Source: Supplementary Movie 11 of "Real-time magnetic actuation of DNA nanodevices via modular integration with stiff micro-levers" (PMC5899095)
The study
The authors build devices from folded DNA (DNA origami), join them to stiff, micron-scale DNA lever arms carrying a 1 µm superparamagnetic bead, and test how they respond to external magnetic fields. There are no cells; everything is purified and imaged in a flow channel on a glass coverslip.

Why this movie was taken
Most recordings follow one device; this one has two rotor assemblies in the same field of view. In the rotor design, a DNA platform is fixed to the coverslip and a rotor arm sits on it through a flexible single-stranded DNA pivot, extended by lever arms, with a bead at a free end. The left assembly has only a single lever arm. Imaging is TIRF fluorescence, shown in cyan in a single panel. In the paper's other rotor movies the lever arms carry Alexa 488; the dye is not restated here. No bead label is mentioned. Field strength, field frequency and frame interval are not stated for this movie. Scale bar 1 µm.

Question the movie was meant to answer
How do two rotor assemblies in one field of view behave under the same applied magnetic field, and how do their motions compare?

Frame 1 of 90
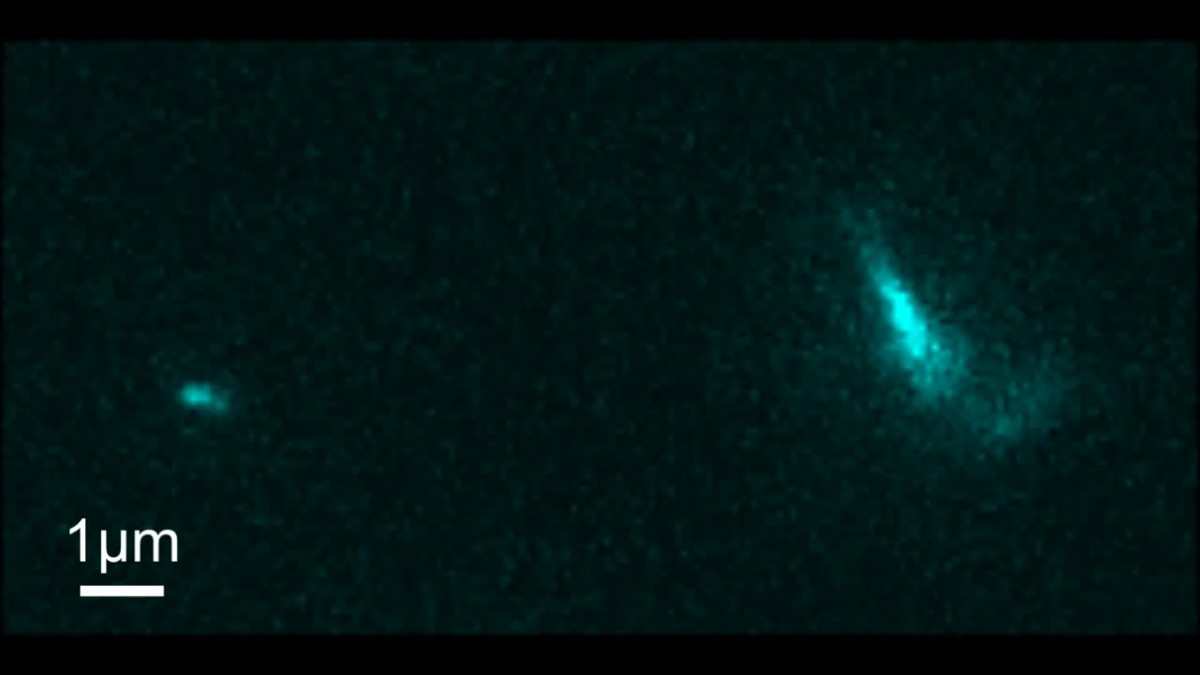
Two DNA rotors sit on the same coverslip, each designed as a fixed origami platform carrying a rotor arm on a flexible single-stranded DNA pivot. Stiff DNA lever arms extend the rotor arm to micron length, and a superparamagnetic bead at a free end acts as the handle. A rotating in-plane field should magnetise the bead and, through its slight magnetic anisotropy, twist it to follow the field, as similar beads do in magnetic tweezers [PMC12895231]. The stiff lever then carries that motion to the nanoscale pivot, against viscous drag and any sticking to the glass. Two assemblies sharing one field test whether they turn in step despite their different builds.

The right rotor holds an extended arm roughly 2.5 µm long, brightest mid-length and fading toward both ends. Because TIRF excites dye only within a few hundred nanometres of the glass, the ends are probably lifted, one of them perhaps by its 1 µm bead. The faint curved haze beyond the lower end may be out-of-focus or scattered light around that bead, which is not itself labelled. The left, single-lever rotor shows only about 0.6-0.8 µm of signal and no haze beside it. Its lever may simply be short, or may tilt out of the excited layer, and its bead cannot be located. One frame cannot show whether either is turning.

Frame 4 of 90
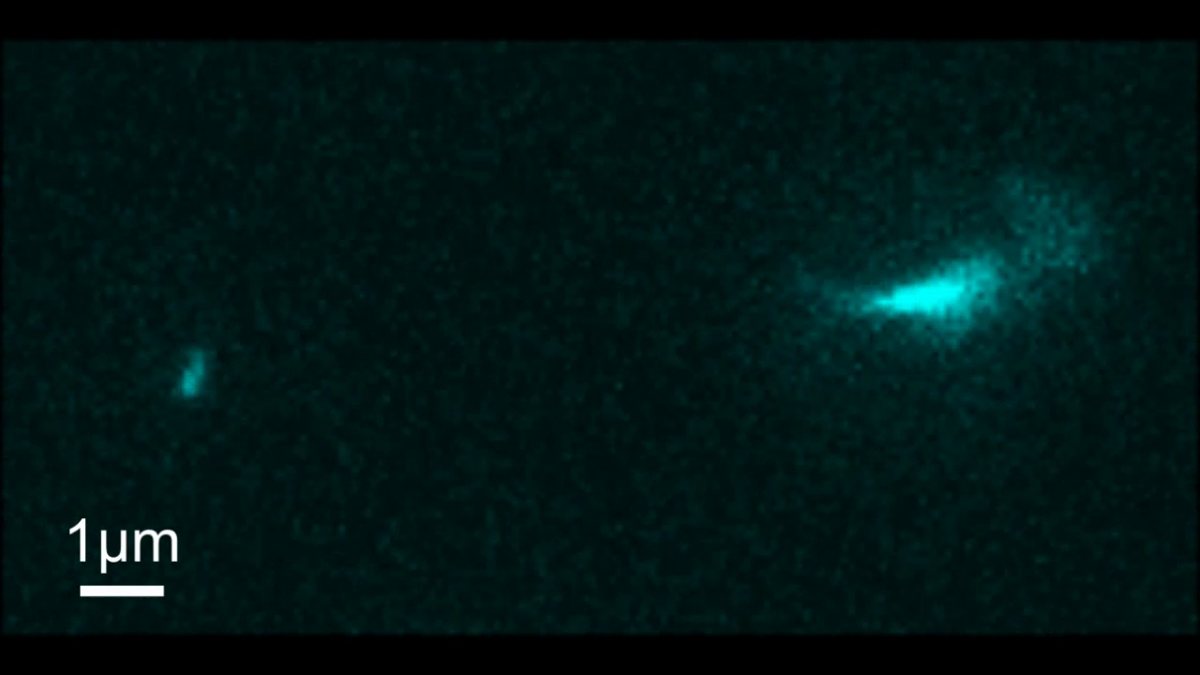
Both rotors are now turning, in the same direction and by nearly the same amount, as expected if one rotating field is twisting both beads. After no visible motion at first (the first two frames look alike even in their noise, so this may be a repeated frame), each arm swings roughly 75–80° counterclockwise, in two steps of about 40°. The arms keep different headings, roughly 50° apart, probably because each bead's easy magnetic axis was fixed at a random angle when it bound its lever. Independent Brownian swings would be unlikely to match this well, though a few frames cannot exclude it.

The right arm turns about a point within its length: its thin tail swings opposite to its broad end, and the haze travels with that broad end, strengthening the idea that the bead is there. The left arm sweeps around one nearly stationary end, fitting a single lever on its pivot. Neither appears stuck to the glass.

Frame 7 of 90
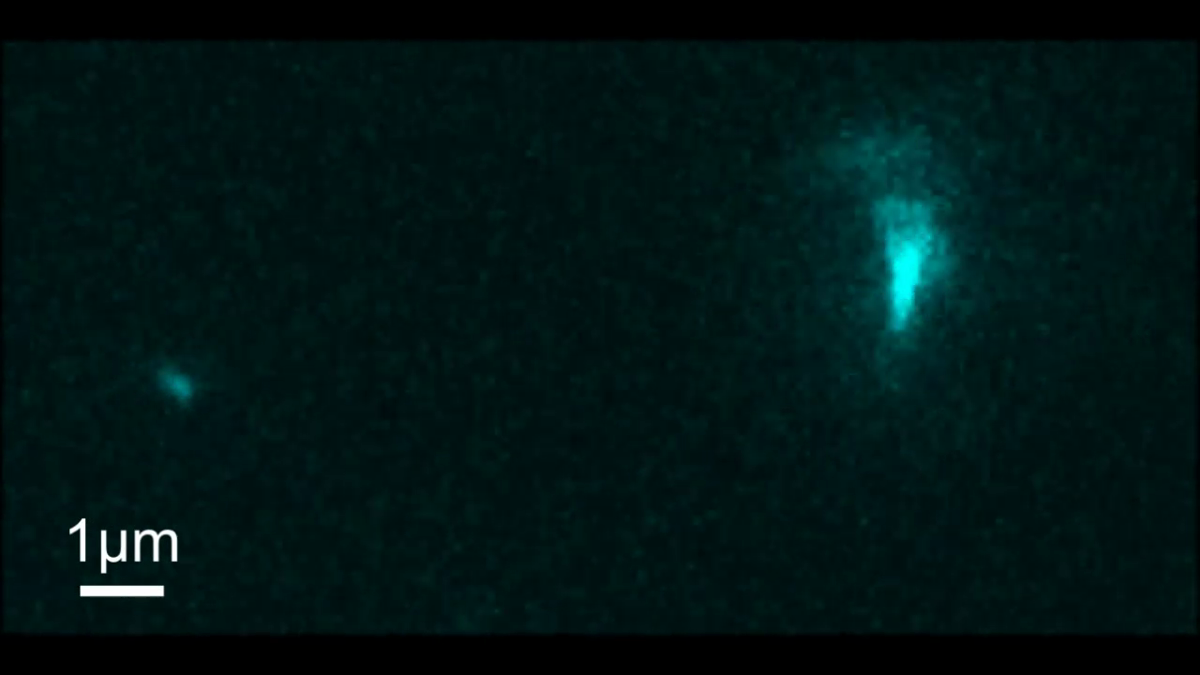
Both rotors keep turning together, each swinging about another 70–75° counterclockwise and bringing the total to roughly 150° since the start. The right arm goes from nearly lateral to nearly upright, while the left arm's free end swings over its anchored end. The roughly 50–55° gap between their headings is preserved, so neither bead is visibly slipping behind the field. This strengthens the case for a single shared drive, with each bead's orientation setting its own offset. One apparent mid-interval pause affects both rotors, but the two frames match even in noise, so a repeated frame is likelier than stalling.

The right arm's successive headings cross near one spot toward its narrow end, probably the flexible single-stranded DNA pivot. The haze keeps its place slightly ahead of the broad end, as expected of a bead firmly held just off the arm's line. The lever therefore seems to carry the torque without visibly bending.

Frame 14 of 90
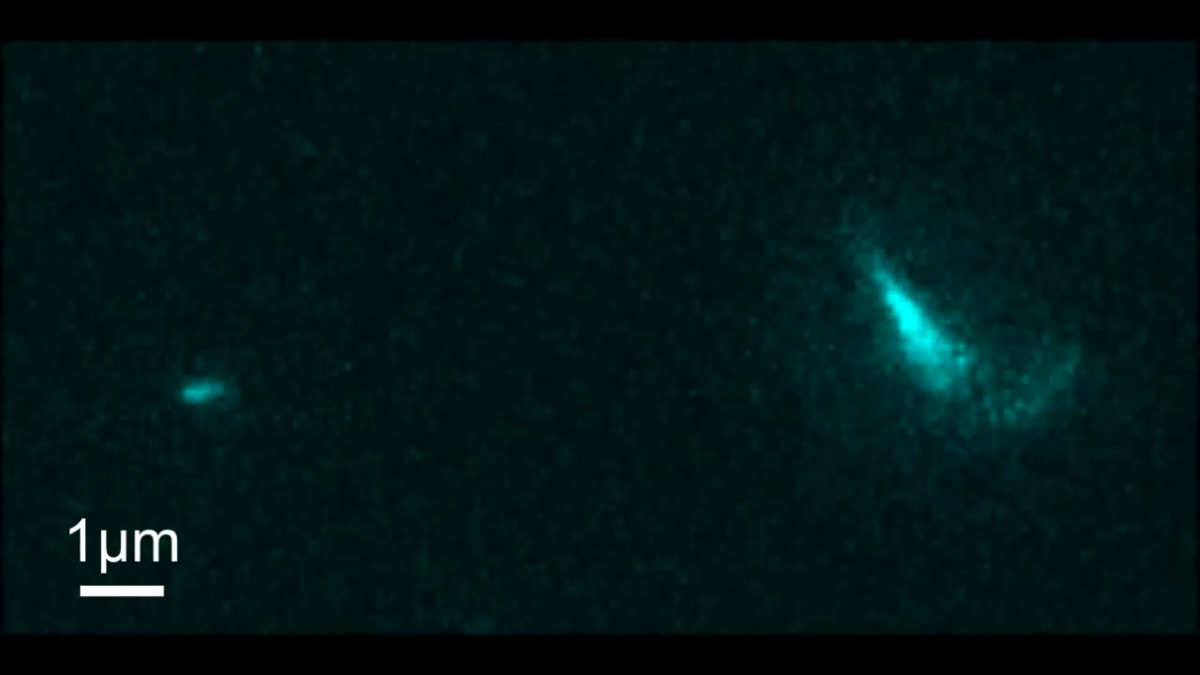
Both rotors complete about one full turn and continue in the same direction, so their pivots allow free rotation rather than only a limited swing. Each arm advances roughly 220–230° counterclockwise, mostly 30–40° per frame; the right arm's broad end passes down the far side and returns just beyond its starting heading. Neither shows an obvious snag or reversal, and no unwinding of the single-stranded DNA pivot is evident, though one turn would probably build little restoring torque.

The left arm stays about 45–65° ahead. That scatter is close to what its short signal allows, so there is no sign of progressive slippage: both beads still seem locked to one field, despite different lever lengths and drag.

The earlier no-bending reading needs softening, because the right arm's faint tail curves backward partway through. Viscous drag on a slightly flexible lever could cause this, as could motion during the exposure.

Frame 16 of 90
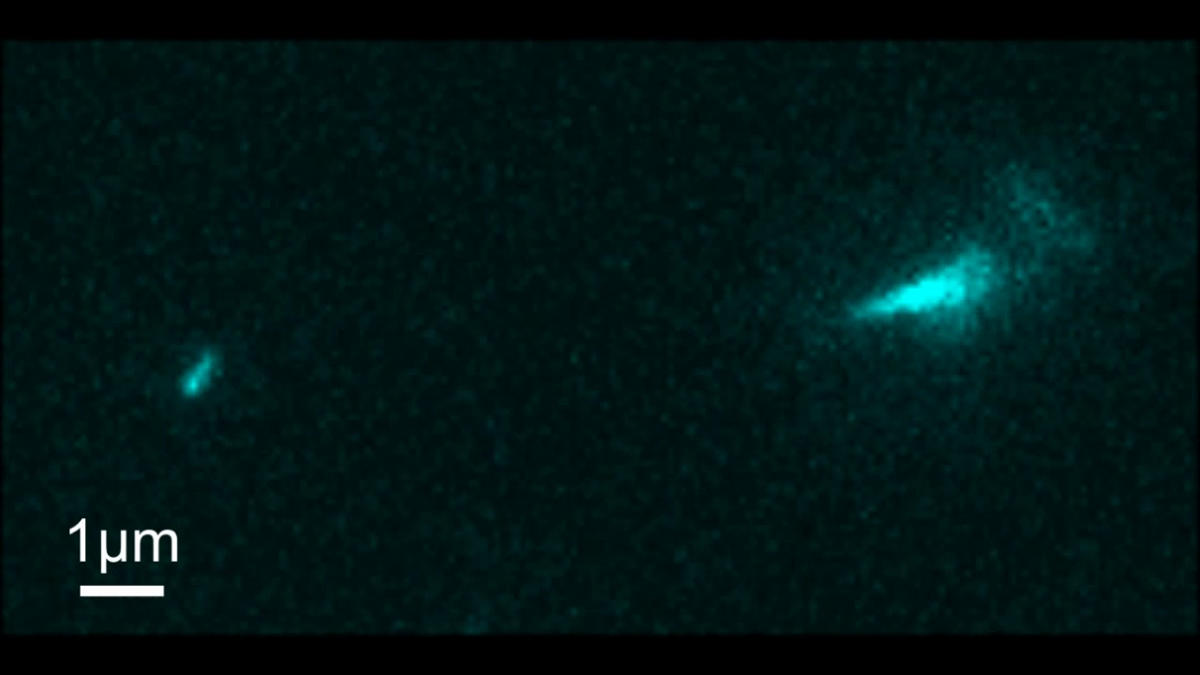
Both rotors keep turning counterclockwise, but over these two steps they match less closely than before: the right arm advances roughly 72°, the left only about 45–55°. The left arm's lead therefore shrinks from about 60–65° to about 40°, at or slightly below its earlier range. How the loss is divided is unclear: the tilt of the left arm's short signal suggests a slow first step, whereas the place its signal has reached around the anchored end suggests two equal steps of about 28°. Brief friction or contact with the glass could have slowed it, or the two beads' lags behind the field may vary differently with drag. A change in the short arm's tilt could also distort its apparent heading, so this is not yet convincing slippage.

Both pivots hold: the left arm still sweeps around its anchored end, and the right arm's tail still swings opposite its broad end. That broad end now flares on its trailing side, probably because the arm moved or fluctuated during the exposure. The haze remains ahead of it, consistent with a firmly attached bead.

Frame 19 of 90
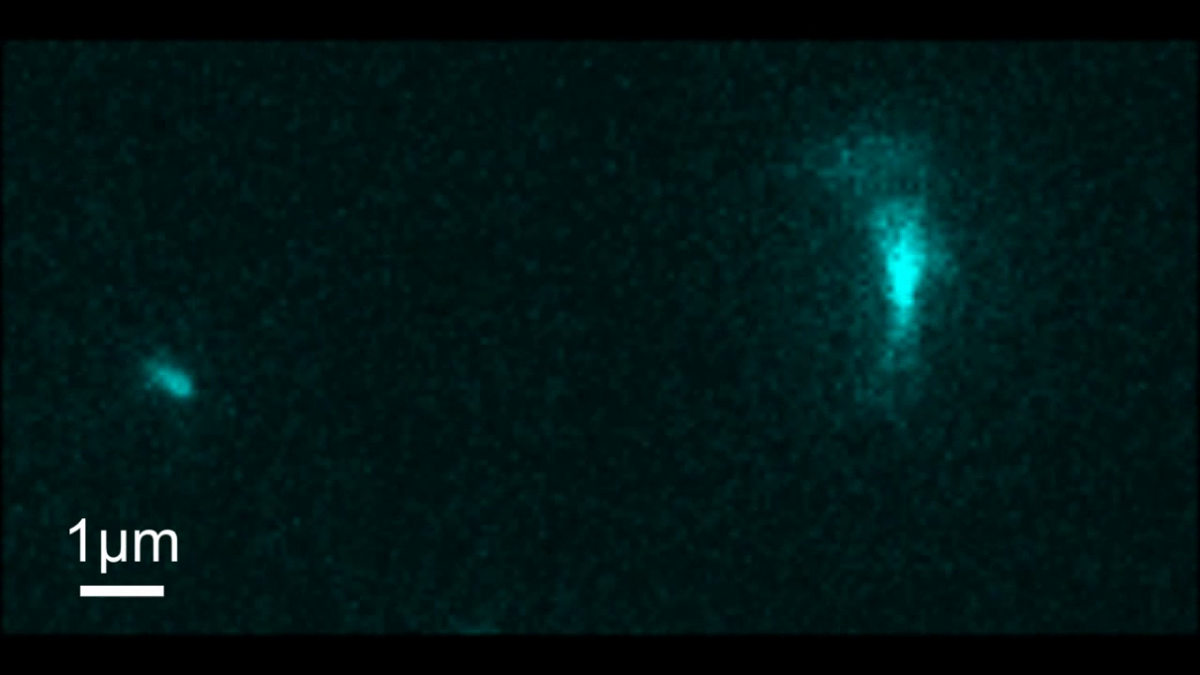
Both rotors go on turning counterclockwise, and the left one slips no further behind. The left arm advances roughly 85° and the right about 75°, so the gap between their headings goes from about 40° to about 50–55°. Much of that gain depends on how the short left signal is read, since its position around the anchored end gives almost no change. The left arm's slowing was therefore small and not progressive: a brief hindrance at the glass, a varying lag behind the field, or a tilt that distorted its short signal, rather than the bead losing the field. A bead that had slipped would be expected to stay behind or fall further back. The pause shared by both is a repeated frame, since even the noise matches.

The left arm still pivots about its bright anchored end while its dimmer free end sweeps around. The right arm's haze stays ahead of its broad end, so the bead remains firmly held. Its faint tail again trails slightly, fitting drag on a flexible lever, although blur during the exposure remains possible.

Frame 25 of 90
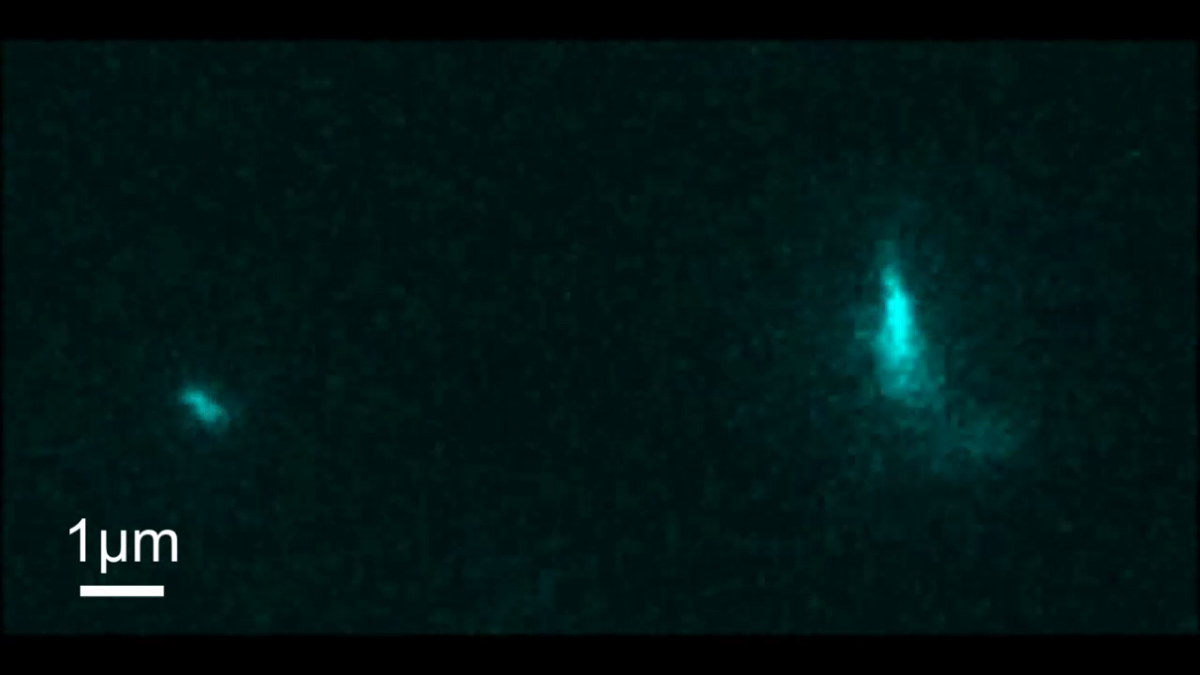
Both rotors make another half turn counterclockwise, bringing each close to two full turns. The right arm's broad end swings over to the far side (about 182°), while the left arm's free end crosses to the opposite side of its nearly stationary anchored end (about 175°). The left arm's lead varies between about 40° and 60°, tending toward the low side of its earlier range, but it does not shrink from one step to the next. Both beads still appear locked to the same field, each roughly keeping its own offset; the scatter is close to what so short a signal allows. Apart from one shared pause that is a repeated frame, steps of the right arm are 33–41°, while those of the left look less even.

The right arm again bows midway: its thin tail trails, while the broad end curves forward toward the leading haze. This supports torque entering at the bead end and drag holding back the tail, although exposure blur or a kinked lever joint could contribute. Neither pivot shows signs of winding up, consistent with a swivelling single-stranded link.

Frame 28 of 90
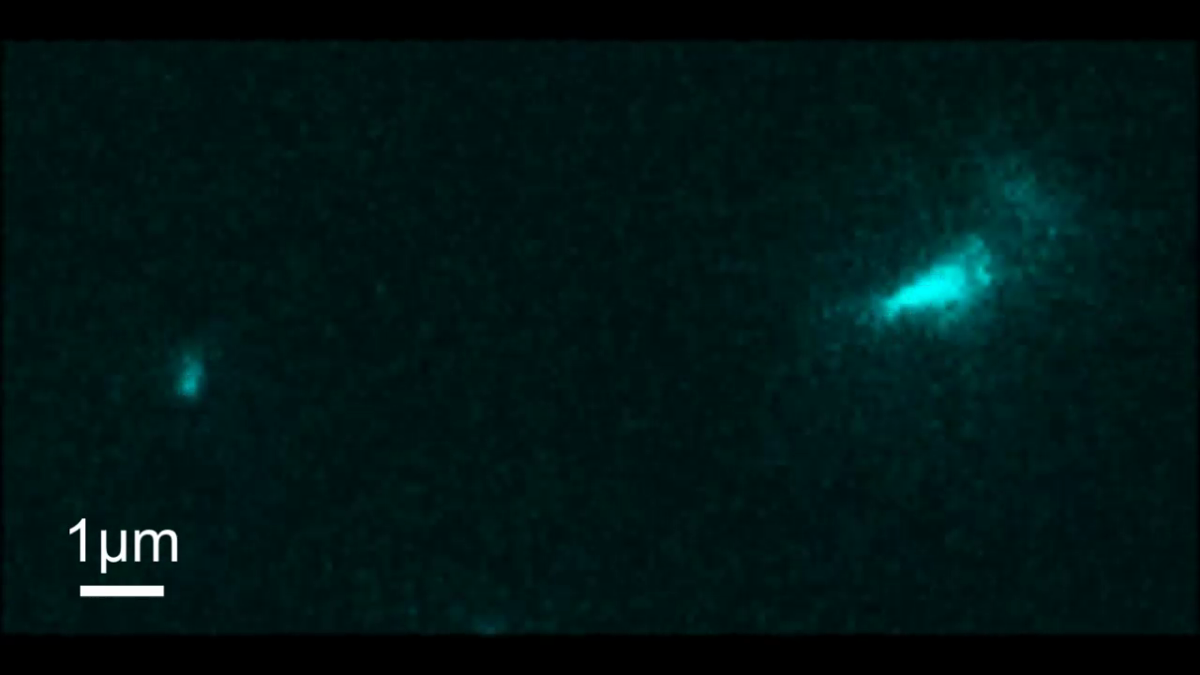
Both rotors pass two full turns since the start, still counterclockwise and without a pause, consistent with a steady rotating field acting on both beads. The right arm advances about 110° in fairly even steps of roughly 30–40°. The left arm covers about 115–120° less evenly, but its lead stays within about 40–60°, so neither bead shows lasting slippage. Neither pivot slows or recoils after two turns, as expected of single-stranded DNA, whose backbone can swivel with little build-up of torque.

The left arm's signal is shorter and dimmer by the end, while its anchored end stays put; its free portion has probably tilted farther out of the TIRF layer. That would also make its heading harder to judge. The right arm's broad end first fans out on its trailing side, then hooks forward toward the leading haze. Lever flexing or out-of-plane wobble near the bead could explain this, though motion during the exposure may contribute.

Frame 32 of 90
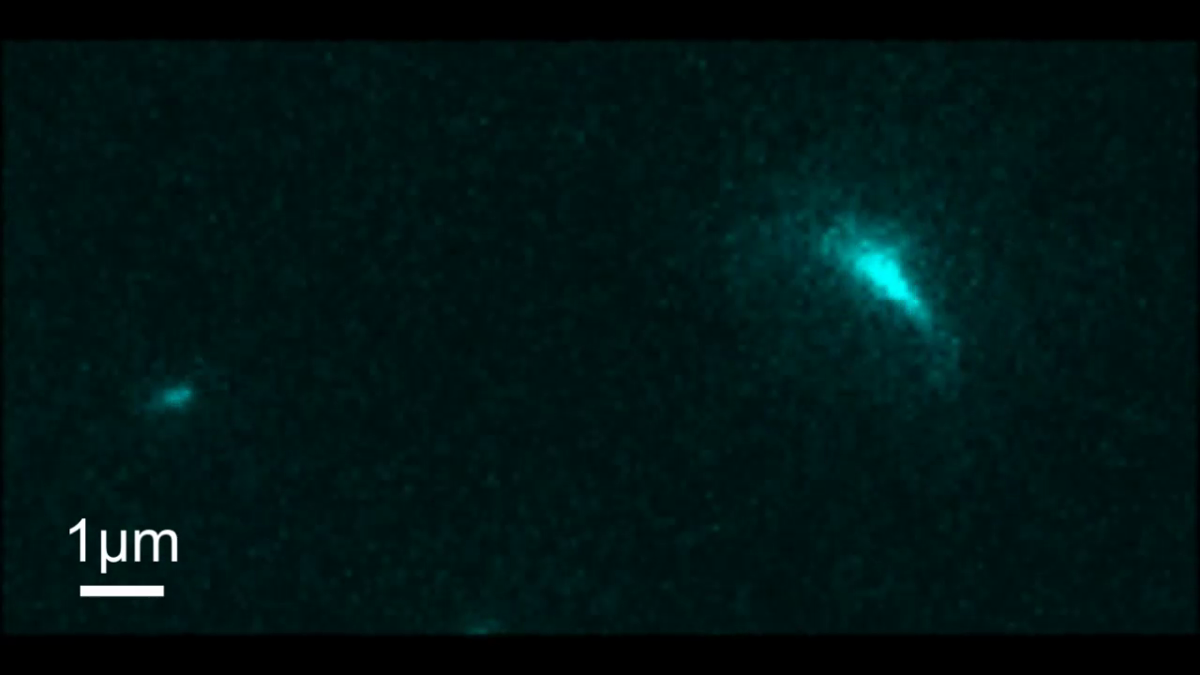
Both rotors stay in step and have now made about two and a half turns, so sharing one field still gives a shared rhythm despite their different builds. The right arm advances about 115° counterclockwise and the left about 110–118°, keeping the left's lead at roughly 55–65°, near the top of its usual range but within the error for so short a signal. Both slow together mid-interval, covering only about 30–35° in two frames, which again reflects a repeated frame rather than friction at either pivot.

The left arm's free portion swings over and past its fixed end without lengthening; its signal is in fact shorter than before, so the lever probably tilts out of the TIRF layer.

The right arm's haze still leads its broad end, and its thin tail again curves backward at two successive headings. That fits viscous drag on a slightly flexible lever, but a fixed kink at a lever joint would look similar; only stopping or reversing the rotation could separate them.

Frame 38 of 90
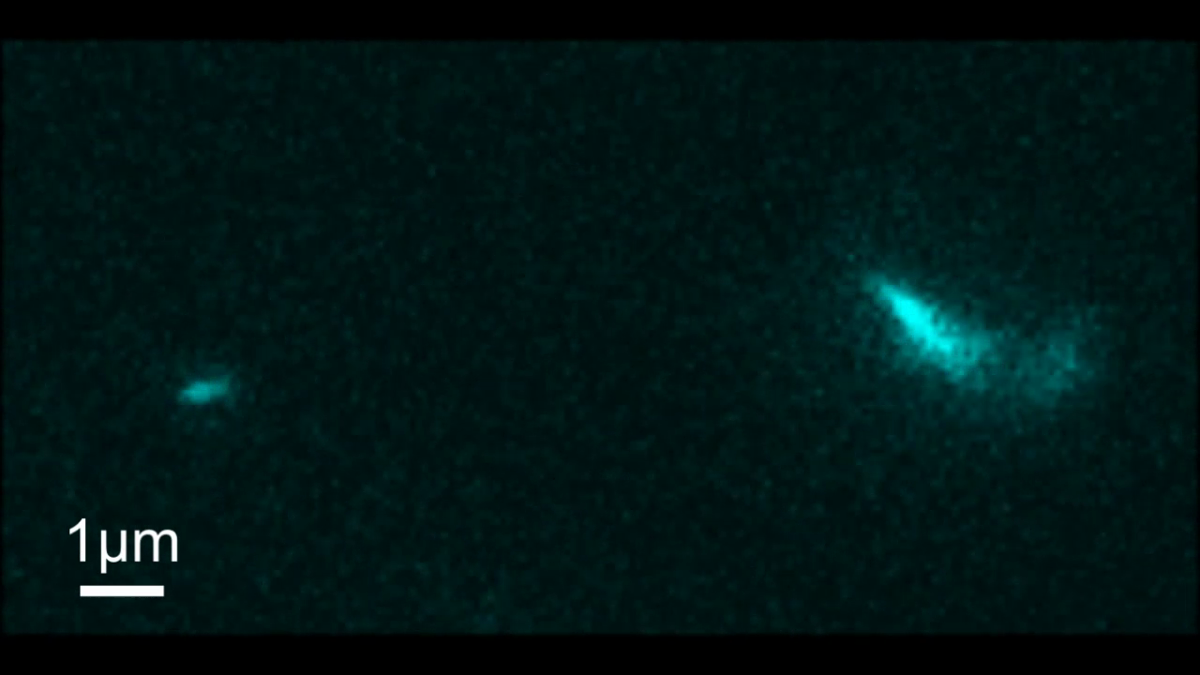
Both rotors make about another half turn counterclockwise (right arm roughly 185–190°, left about 170–175°), completing about three turns with no sign of a limit at either pivot. The left arm's lead drifts from about 65° to about 50°, within its usual range, so both beads still appear locked to the shared field. A turn of only about 35–40° by the right arm over two frames mid-interval again affects both rotors, so a repeated frame is more likely than friction.

The right arm's haze is weak while its broad end crosses the far side, then becomes a distinct patch ahead of it as the arm returns near its starting heading, where the haze was also seen at first. A heading-dependent bead height, or uneven TIRF light scattering off the bead, could explain this. The thin tail trails early, straightens, then almost disappears, probably lifting out of the excited layer. The changing curvature slightly favours a flexible or wobbling lever over a fixed kink, although tilt could mimic it.

